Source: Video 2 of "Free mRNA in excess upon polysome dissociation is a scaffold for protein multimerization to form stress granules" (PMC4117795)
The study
The authors use cultured normal rat kidney (NRK) cells to study how stress granules, which are mRNA-containing bodies in the cytoplasm without a membrane, are controlled. They change the state of ribosomes on mRNA, protein folding and the supply of RNA and RNA-binding proteins.

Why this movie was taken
It follows living cells when a second translation drug is added to an existing treatment. Cells were transfected with a GFP-YB-1 plasmid (0.5 µg/mL); YB-1 is an mRNA-binding protein used here as a stress granule marker. They were kept for 2 h in 10 µM VER-155008 (HSP70 inhibitor) plus 2.5 µg/mL puromycin (releases ribosomes from mRNA). Cycloheximide (20 µg/mL), which blocks elongation and keeps ribosomes on mRNA, was then added to the incubation buffer. Single greyscale panel of GFP-YB-1 fluorescence; one image every 3 min for 63 min (21 frames). The exact delay between adding cycloheximide and the first frame is not stated. No printed clock or scale bar.

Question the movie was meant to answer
Does the distribution of GFP-YB-1 in the cell change after cycloheximide is added, and if so how and when?

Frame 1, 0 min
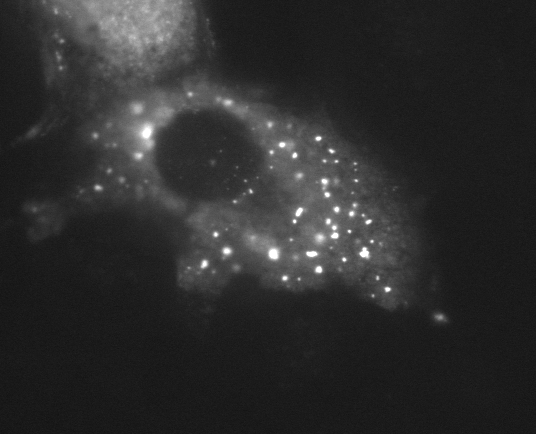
This NRK cell carries GFP-YB-1, a protein that coats mRNA with little sequence preference, so its signal largely reports where cytoplasmic mRNPs are. In a translating cell, ribosomes occupy much of the mRNA in polysomes and YB-1 is spread through the cytoplasm. Here puromycin has been ending nascent chains early and releasing ribosomes, while VER-155008 has inhibited HSP70, probably letting misfolded proteins accumulate. Ribosome-free mRNA offers binding surface for YB-1 and other RNA-binding proteins, and these mRNPs can condense into stress granules.

The cell is in that condensed state now: dozens of compact GFP-YB-1 granules of varied size fill the cytoplasm, and a few elongated or paired ones may be fusing, though one frame cannot show this. A diffuse pool remains between them, so not all YB-1 is in granules. The nucleus largely excludes YB-1; the tiny puncta across it probably lie in the thin cytoplasm above or below. The neighbouring cell has mostly diffuse signal and few small puncta, but its thick body is out of focus.

Cycloheximide tests whether granules depend on a continuing supply of ribosome-free mRNA. If mRNA exchanges between granules and polysomes, holding ribosomes on it should drain the granules; static aggregates should persist.

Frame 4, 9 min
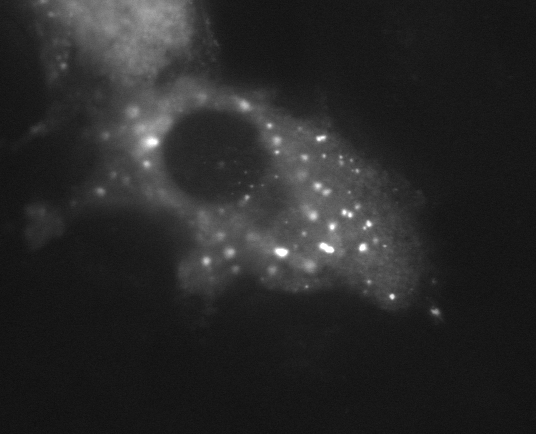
The cell is remodelling its granules by contact and merging, and cycloheximide has not yet caused a clear loss. Compact GFP-YB-1 granules fall from about 80 at 0 min to about 56 at 3 min, but that drop comes in one step as the image softens, and the number then holds through 9 min. Mid-sized granules are missing as much as the smallest, and the diffuse signal between granules is unchanged once background is allowed for. Defocus probably explains much of the thinning, although a small real loss is possible.

The granules move and meet. In the broad lobe, two bright ones lay side by side at 6 min and now form one elongated body, consistent with fusion, although close docking would look the same. Another elongated granule nearer the nucleus becomes rounder by 6 min and its small neighbour is no longer separate, so at least some granules can probably coalesce and relax like liquids within minutes. Merging lowers the count without releasing any YB-1.

If mRNA exchanges between granules and ribosomes, cycloheximide should cut resupply, but too little time may have passed for that to show.

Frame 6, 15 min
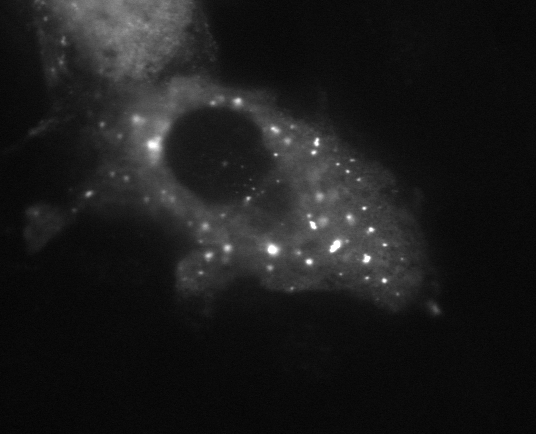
Most of the granule population is holding, so any dissolution under cycloheximide is still slow and partial. About 59 compact GFP-YB-1 granules are found at both 9 and 15 min, and many mid-sized ones that were blurred at 9 min are resolved again now that the image is sharper. The large granules stay bright and many tiny puncta toward the cell's outer edge remain crisp. Compared with 0 min, however, several medium granules in the cytoplasm just beyond the nucleus are faint or cannot be found, and the share of signal in granules has slipped from about 9% to 7%. The cytoplasm looks darker only because the whole background does, so the diffuse pool shows no rise.

The granules remain mobile and keep meeting. The joined body in the broad lobe has turned but is still elongated and lumpy, so its partners are either docked or coalescing slowly. The bright granule below the nucleus has become rounder, which could be liquid-like relaxation or simply rotation. Probably mRNA exchange with ribosomes has not yet removed enough material to destabilise the larger granules.

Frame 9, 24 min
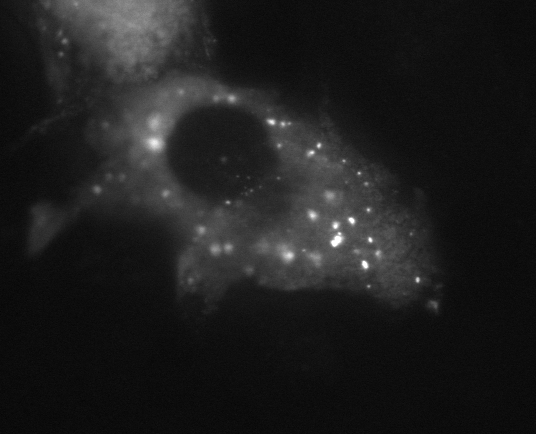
Granule loss is now becoming real but is still partial: compact granules fall from about 59 at 15 min to 41, more than the slight softening of the image explains, while the large ones persist. Most GFP-YB-1 in this cell is diffuse; granules hold only about 6% of its signal, so their slow release hardly brightens the cytoplasm. Remodelling continues. In the broad lobe, several granules have drawn close around the joined body, which now carries a small granule at its side. That body is still lumpy about 15 min after its partners met, so either they are only docked or they coalesce slowly. HSP70 inhibition might stiffen such granules, but this movie cannot test that.

The bright granule below the nucleus stays compact until 21 min, then becomes broad and dim by 24 min, as does a smaller granule beside it. They may be loosening as mRNA leaves, but neighbours along that edge soften too, so a shift in height is at least as likely. One bright punctum appears to travel outward toward the cell tip, perhaps along microtubules.

Small puncta near the tip are only slightly fewer. If cycloheximide is drawing mRNA onto ribosomes, the transfer has not yet emptied the main granules.

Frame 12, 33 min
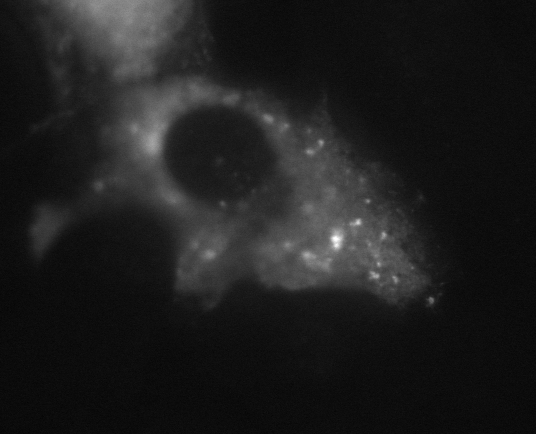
The granules now begin to come apart, in the clearest sign so far that they are draining under cycloheximide. Losses have been speeding up: the share of GFP-YB-1 signal in granules falls from about 6% at 24 min to 4% at 30 min and 2% at 33 min, more than defocus alone should cause. Up to 30 min several larger granules are still bright and compact; by 33 min nearly all are dimmer and the diffuse GFP-YB-1 between them is nearly a tenth brighter than at 30 min, as expected if YB-1 and its mRNA are returning to the cytoplasm, although defocus may add to it. Toward the cell tip, a granule that was compact at 24 min stretches by 30 min while keeping most of its signal, and at 33 min a loose cluster of small dots lies there. The joined body is ragged but has lost little of its signal, so granules do not all yield at once. Defocus contributes around the nucleus, but it would not fragment granules where the peripheral texture stays crisp.

The granules below the nucleus that had softened at 24 min look compact again at 30 min, so that softening was probably a height change.

An accelerating loss may reflect a threshold: as ribosomes retain more mRNA, too little free mRNP probably remains to hold each granule together. Breakup into pieces hints at uneven internal cohesion.

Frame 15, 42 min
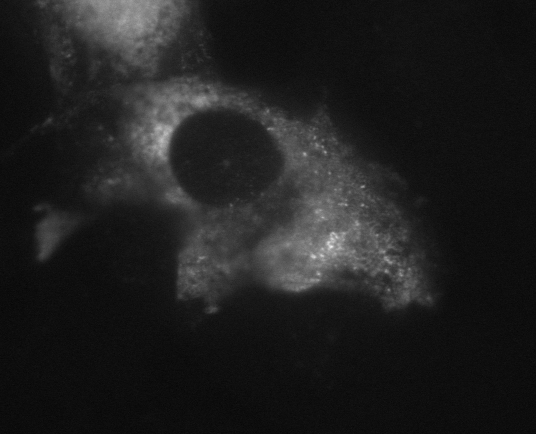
The cell is now taking its stress granules apart, and they break into pieces as they drain. Between 33 and 36 min, the granules along the nuclear edge and the pair farther out each give way to loose groups of small GFP-YB-1 dots. The joined body lasts longer: it keeps a bright core at 36 min, is smaller at 39 min, and by 42 min only a patch of dots with about 40% of its 33 min signal remains. The large granule on the far side of the nucleus blurs into a broad bright area at 33 to 39 min, and at 42 min that area resolves into fine grain. Image detail is sharper at 42 min, so defocus cannot explain the missing granules, although it does exaggerate the new grain in the cytoplasm.

Cycloheximide is probably keeping mRNA on ribosomes, removing the mRNP contacts that bridge neighbouring parts of a granule. In U-2 OS cells recovering from arsenite, large stress granules likewise broke into smaller foci that then vanished, interpreted as a loose shell dissolving before denser cores (PMC5014549); the dots here could be such cores or smaller mRNP clusters. Hsp70 defects slow granule clearance in yeast (PMC4536325), but HSP70 inhibition has not locked these granules into irreversible aggregates.

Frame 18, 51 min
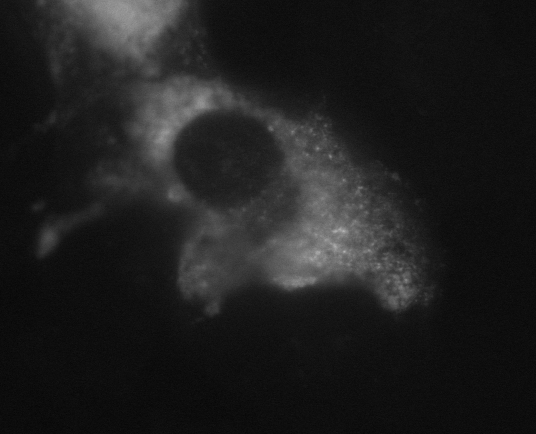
The cell has finished dismantling its large granules and is now dispersing the fragments. The patch of GFP-YB-1 dots left by the joined body is still bright at 42 min, spreads and loses its brightest points by 45 to 48 min, and by 51 min is only slightly brighter than the surrounding cytoplasm. The freed mRNPs are probably separating by diffusion and shedding their remaining contacts as ribosomes stay on the mRNA. Defocus softens the region around the nucleus at 48 and 51 min, so the smoothness there overstates the loss, but dots near the cell tip remain resolved and no large granules re-form among them.

These small puncta may be mRNPs or polysome clusters too small to rebuild a granule; GFP-YB-1 alone cannot say which. A soft, rounded body at the nuclear edge could be a leftover granule or thicker cytoplasm. The process on the far side of the nucleus narrows, so the cell is also changing shape.

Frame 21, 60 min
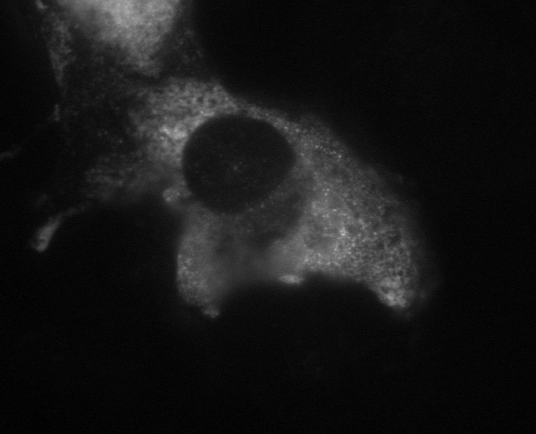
The cell has settled into a dispersed state: its mRNPs fill the cytoplasm as a fine network and no stress granules re-form. Sharper focus around the nucleus at 60 min removes the doubt I had at 51 min, because GFP-YB-1 there resolves into a mesh with small dark gaps, probably organelles that exclude mRNPs, and no large granules are hidden in it. The texture is close to that of the cell in the companion assembly movie soon after puromycin and VER-155008, before its granules appear. The patch left by the joined body persists only as a few brighter dots, so the last fragments disperse slowly after the breakup.

The neighbouring cell agrees: the row of compact granules along its thin outer edge, present from 0 min and still partly there at 27 min, had faded by 33 min, showed small dots by 42 min, and that edge is now a fine mesh. Its change at about the same time suggests a shared cause.

The rounded body at the nuclear edge now looks like a small protrusion of ordinary grainy cytoplasm, so it is probably not a leftover granule. The bright strip along the concave margin shortens steadily, more likely a thick or folded edge than a granule.

The stable endpoint fits mRNA held on ribosomes by cycloheximide, although this movie shows neither polysomes nor a cell without the drug.

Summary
GFP-YB-1 coats mRNA, so its granules show where this NRK cell stores condensed mRNPs. At 0 min, under puromycin and the HSP70 inhibitor, about 80 compact granules lie in a larger diffuse pool and hold at least 9% of the cell's signal (the brightest are clipped), probably because ribosome-free mRNA offers many sites for contact between mRNPs. Until about 24 min the granules move, meet and sometimes merge, and some medium ones fade, but the large ones persist. Loss then speeds up: the granule share falls from about 6% at 24 min to 2% at 33 min. From 33 min granules become groups of small dots, and by 42 min the largest joined body is only a patch. That patch disperses from 45 min, and by 60 min YB-1 forms a fine mesh with no large granules. The likely mechanism is exchange: cycloheximide keeps mRNA on ribosomes, so the free mRNPs that support granules run down. It may also oppose puromycin directly, since it reduces puromycin incorporation in HeLa cells (PMC8464072). The movie does not show ribosomes. Breakup into pieces suggests that the granules lose internal bridges rather than shrinking evenly, as reported for large granules after arsenite in U-2 OS cells (PMC5014549).

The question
Yes: GFP-YB-1 leaves the large granules for small puncta and a dispersed network, while total signal in the cell falls by less than a tenth. The change is slow and partly obscured by focus to about 24 min, accelerates to 33 min, appears as visible breakup from 33 to 42 min, and is nearly complete by 51 to 60 min. Compare 0 and 15 min with 42 and 60 min, where resolved fine texture rules out defocus as the reason large granules are missing. Timing is only partly answered, because focus drifts and the delay after cycloheximide addition is unknown. It does not prove cause, as no cell goes without cycloheximide over the same period. In the companion movie, without cycloheximide, granules are still growing 79 min after puromycin and VER-155008, which argues against early spontaneous loss but ends before this movie begins. A neighbouring cell loses its few granules at about the same time.

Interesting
The granules do not all yield at once: one near the cell tip fragments between 30 and 33 min, others by 36 min, and the joined body between 33 and 42 min. Each could cross a threshold in free mRNP supply that depends on its size, with denser cores left behind. I am fairly sure of the fragmentation, less sure of the threshold. Varying the cycloheximide dose, while imaging poly(A) RNA and G3BP1 in confocal stacks, would test it.

The joined body stays elongated or lumpy from 9 min to its breakup, whereas another elongated granule near the nucleus became round by 6 min. Its partners may be docked or very viscous, perhaps because HSP70 is inhibited, but not every granule behaves that way. I am confident of the shapes, not the cause. FRAP and fusion times with and without VER-155008 would test it.

A faint punctum near the nuclear centre moves with the nucleus and is seen again at 60 min, while the brighter puncta across the nucleus fade. It may be nuclear YB-1 that does not respond to ribosome state, or cytoplasm above the nucleus. I am moderately sure it persists, unsure where it lies. Confocal stacks with lamin and nucleolar markers would place it.

